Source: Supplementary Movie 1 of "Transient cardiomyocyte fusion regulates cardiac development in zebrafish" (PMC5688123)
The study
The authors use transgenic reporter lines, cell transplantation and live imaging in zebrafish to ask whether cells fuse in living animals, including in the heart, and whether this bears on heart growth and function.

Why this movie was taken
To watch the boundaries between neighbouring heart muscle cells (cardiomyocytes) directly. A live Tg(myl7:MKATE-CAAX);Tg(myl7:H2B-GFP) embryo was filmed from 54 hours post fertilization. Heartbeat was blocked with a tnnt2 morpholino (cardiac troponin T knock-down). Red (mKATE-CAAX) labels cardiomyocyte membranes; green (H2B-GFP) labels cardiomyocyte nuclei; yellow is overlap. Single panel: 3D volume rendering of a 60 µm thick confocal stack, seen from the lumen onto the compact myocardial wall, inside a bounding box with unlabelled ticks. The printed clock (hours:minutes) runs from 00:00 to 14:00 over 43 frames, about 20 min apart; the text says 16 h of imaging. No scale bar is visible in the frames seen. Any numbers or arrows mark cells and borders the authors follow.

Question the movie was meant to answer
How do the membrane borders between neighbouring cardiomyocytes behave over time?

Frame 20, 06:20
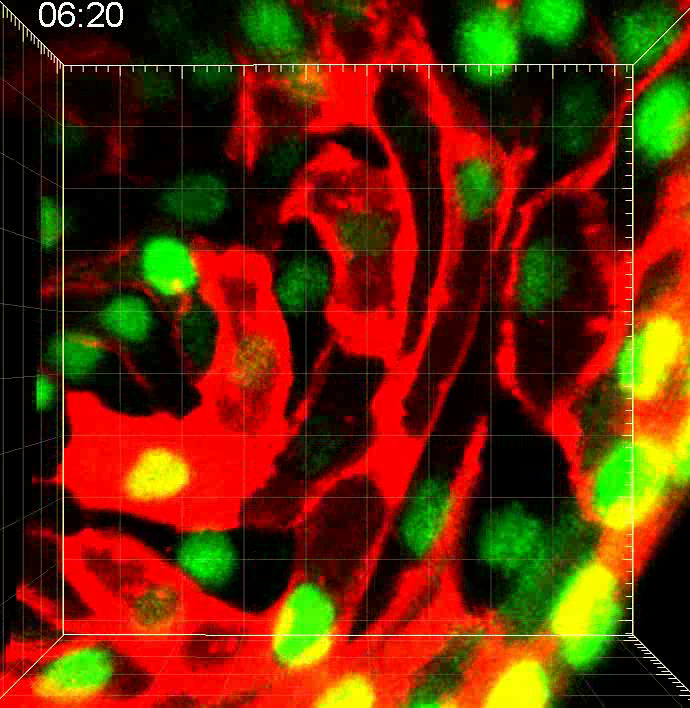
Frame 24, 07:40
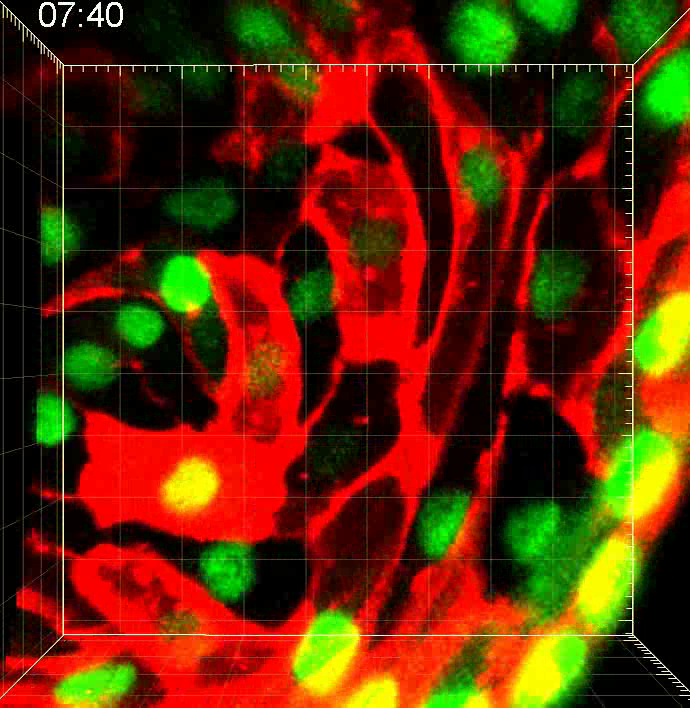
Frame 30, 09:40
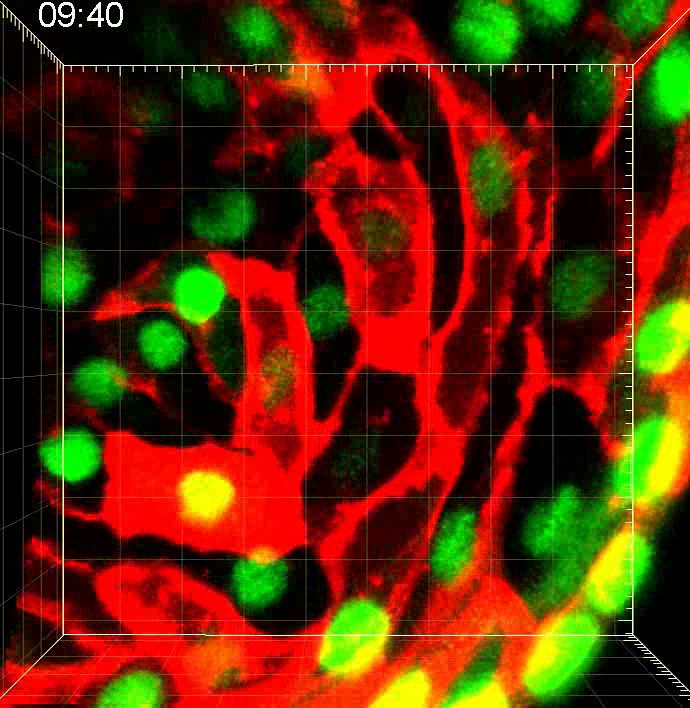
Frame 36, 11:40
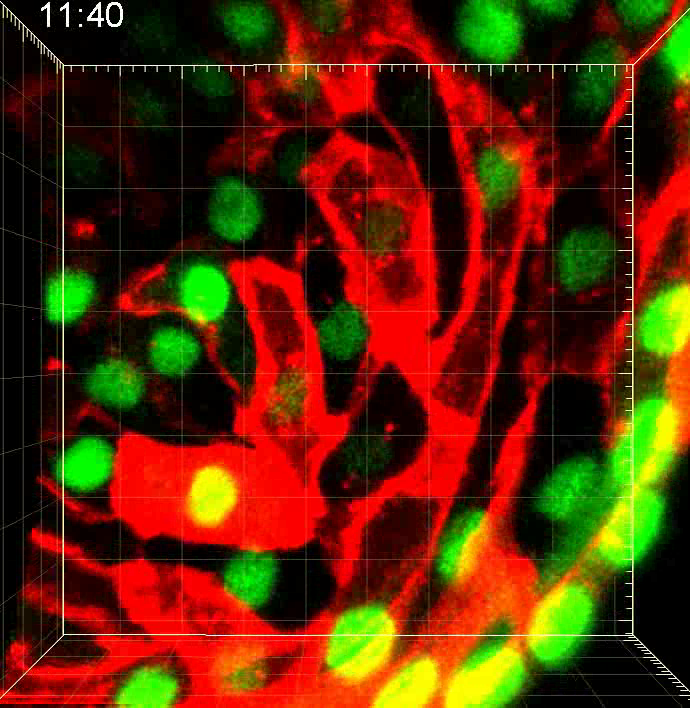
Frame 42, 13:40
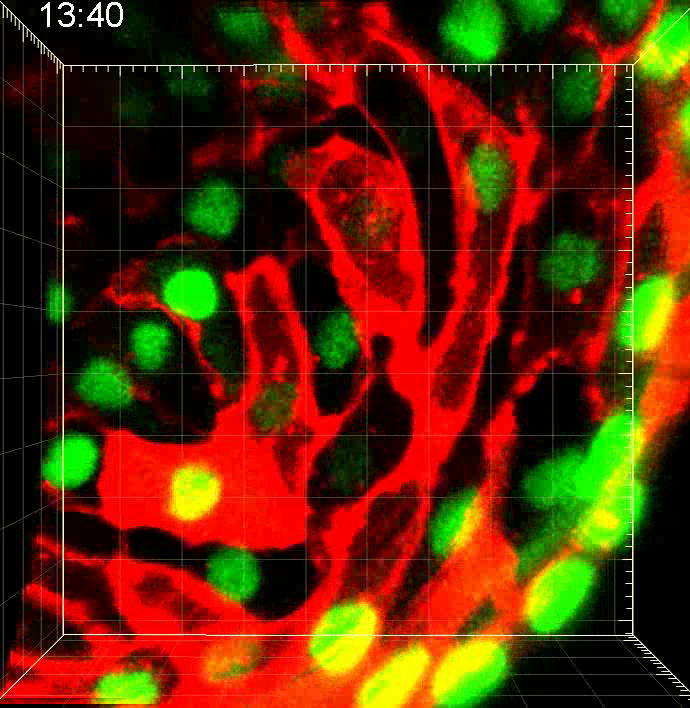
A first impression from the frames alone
An established border breaks at its middle, is briefly bridged, then is mostly lost through the end. Seen: the border is continuous at 06:20, has a mid-length break from 07:00, is bridged by a beaded line around 10:00-11:00, and is specks or a dim trace from 11:40 to 14:00. Breaking from the middle into beads, with bright segments on either side, resembles local membrane disruption. Inference: it could be a fusion opening that tries to reseal. Neither nucleus crosses, and diffuse MKATE-CAAX stays unequal, so shared contents are not shown.

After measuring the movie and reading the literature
Heart-cell border dims; an opening is not shown
In one stilled zebrafish heart, a border between two muscle cells grows weak in the middle and then along its length, but a faint line remains in every frame measured, and the movie alone cannot show whether the cells ever joined.

Whether this border opened cannot be settled here: that needs optical sections or a cytoplasmic tracer, and neither is available. What can be measured is one border, in one heart, in one rendered movie.

If two heart muscle cells fuse, the membrane between them should go. The first reader saw a border break in its middle from 07:00, gain a beaded bridge near 10:00-11:00, and mostly vanish from 11:40. I matched this to the left edge of a rounded dark cell, R, against a dark strip that leads to the authors' cell 1. The match is mine.

The dimming is real. The traced border falls from a median of 237 at 06:20 to 165 at 11:00 and 75 at 14:00. The 'break' is less clear. The weak middle is already present in the frames before it, and at 06:20 itself.

Complete loss is not seen. With one fitting method, the R border has contrast 22-80 in 23 of 23 frames; the opening the authors mark between cells 1 and 2 has 5-16 in 6 of 6. The border also beats two control positions inside R in 23 of 23 frames, but by twofold in only 13.

Several results limit this. Early on, the gap is so short that blur from its bright ends could make the line (6 frames). Some single rows come close to background. R's bottom border brightens while its top border fades, so the cell does not simply fade as a whole. An earlier comparison suggesting the strip stays darker than R failed once the statistics were matched (15 of 23), so nothing here tests mixing. And a line in a thick projection does not prove membrane at every depth.

I favour a persisting border whose signal weakens through tilt, depth change or redistribution as R changes shape, at about 60%. The cause is inferred. A local fusion opening stays possible at about 20%.

The source paper, the nearest result, describes two other borders of this movie and infers transient fusion. This third border is unmarked, and the figure stops at 10:00. Figs 2 and 8 and the supplementary text add no test of it.

Verdict: dimming confirmed, complete loss not seen, fusion undecided. Reslicing the original stack at frames 22, 30, 35, 39 and 43 would decide it. The modest lesson is that an apparent gap in such a rendering should be compared with true background, and with blur, before it is called an opening.

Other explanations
1. Local fusion opening, with or without resealing (about 20%). For: local dip with bright sides, weak rows of 35-47, early gap too short to separate from blur, and the paper infers such events in this heart. Against: signal stays above the authors' opening in 23 of 23 frames. No test of mixing is available: with matched statistics the strip is darker than R in 15 of 23 frames, equal in 2 and brighter in 6, so I withdraw my earlier use of strip darkness (a check compared a minimum with a median). The marker is membrane-tethered anyway.
2. Junction remodelling without fusion, or R starting to leave the wall (about 15%). For: beads, specks and a fading top arc. Against: tnnt2a morpholino alone did not induce cardiomyocyte extrusion in wild type; R's nucleus stays visible.
3. Bleaching or reporter loss (about 5%). Against: flat mean red, brightening neighbour and bottom borders.

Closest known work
PMC5688123 (source, opened): nearest. Same movie and same kind of event, two other borders said to dissolve or form and read partly as transient fusion. What is left as new is only a third, unmarked border and the background-level measurement of it.
PMC13390394 (opened in passages): cardiomyocyte fusion in adult mouse hypertrophy by lineage tracing; no live border imaging. It cites a mouse study (Ali 2020) that I did not open.
PMC6329608 (opened in passages): klf2-mutant extrusion; used only for the extrusion rival.
PMC5477525 (opened in passages): tnnt2a morphants; context.
PMC8916774, PMC7000217: search results only, not opened.

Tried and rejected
Yellow-nucleus cell and slender neighbour as the pair: their border becomes visible only after 06:20. Right border of the slender nucleated cell: brightens late. Repeated or spliced frames: none, frame differences 9-34. Strip darker than R as a test of separate contents: failed when the statistics were matched (15 of 23), withdrawn. Whole-outline fading of R: rejected, since the bottom border brightens. Residual line as proof of membrane in the early break: rejected for 6 frames because of blur. My first verdict of 'artefact': dropped, because the cause of dimming was not tested. Frames 19, 40 and 42 were viewed or skipped but not fitted. Literature searches gave no closer report.

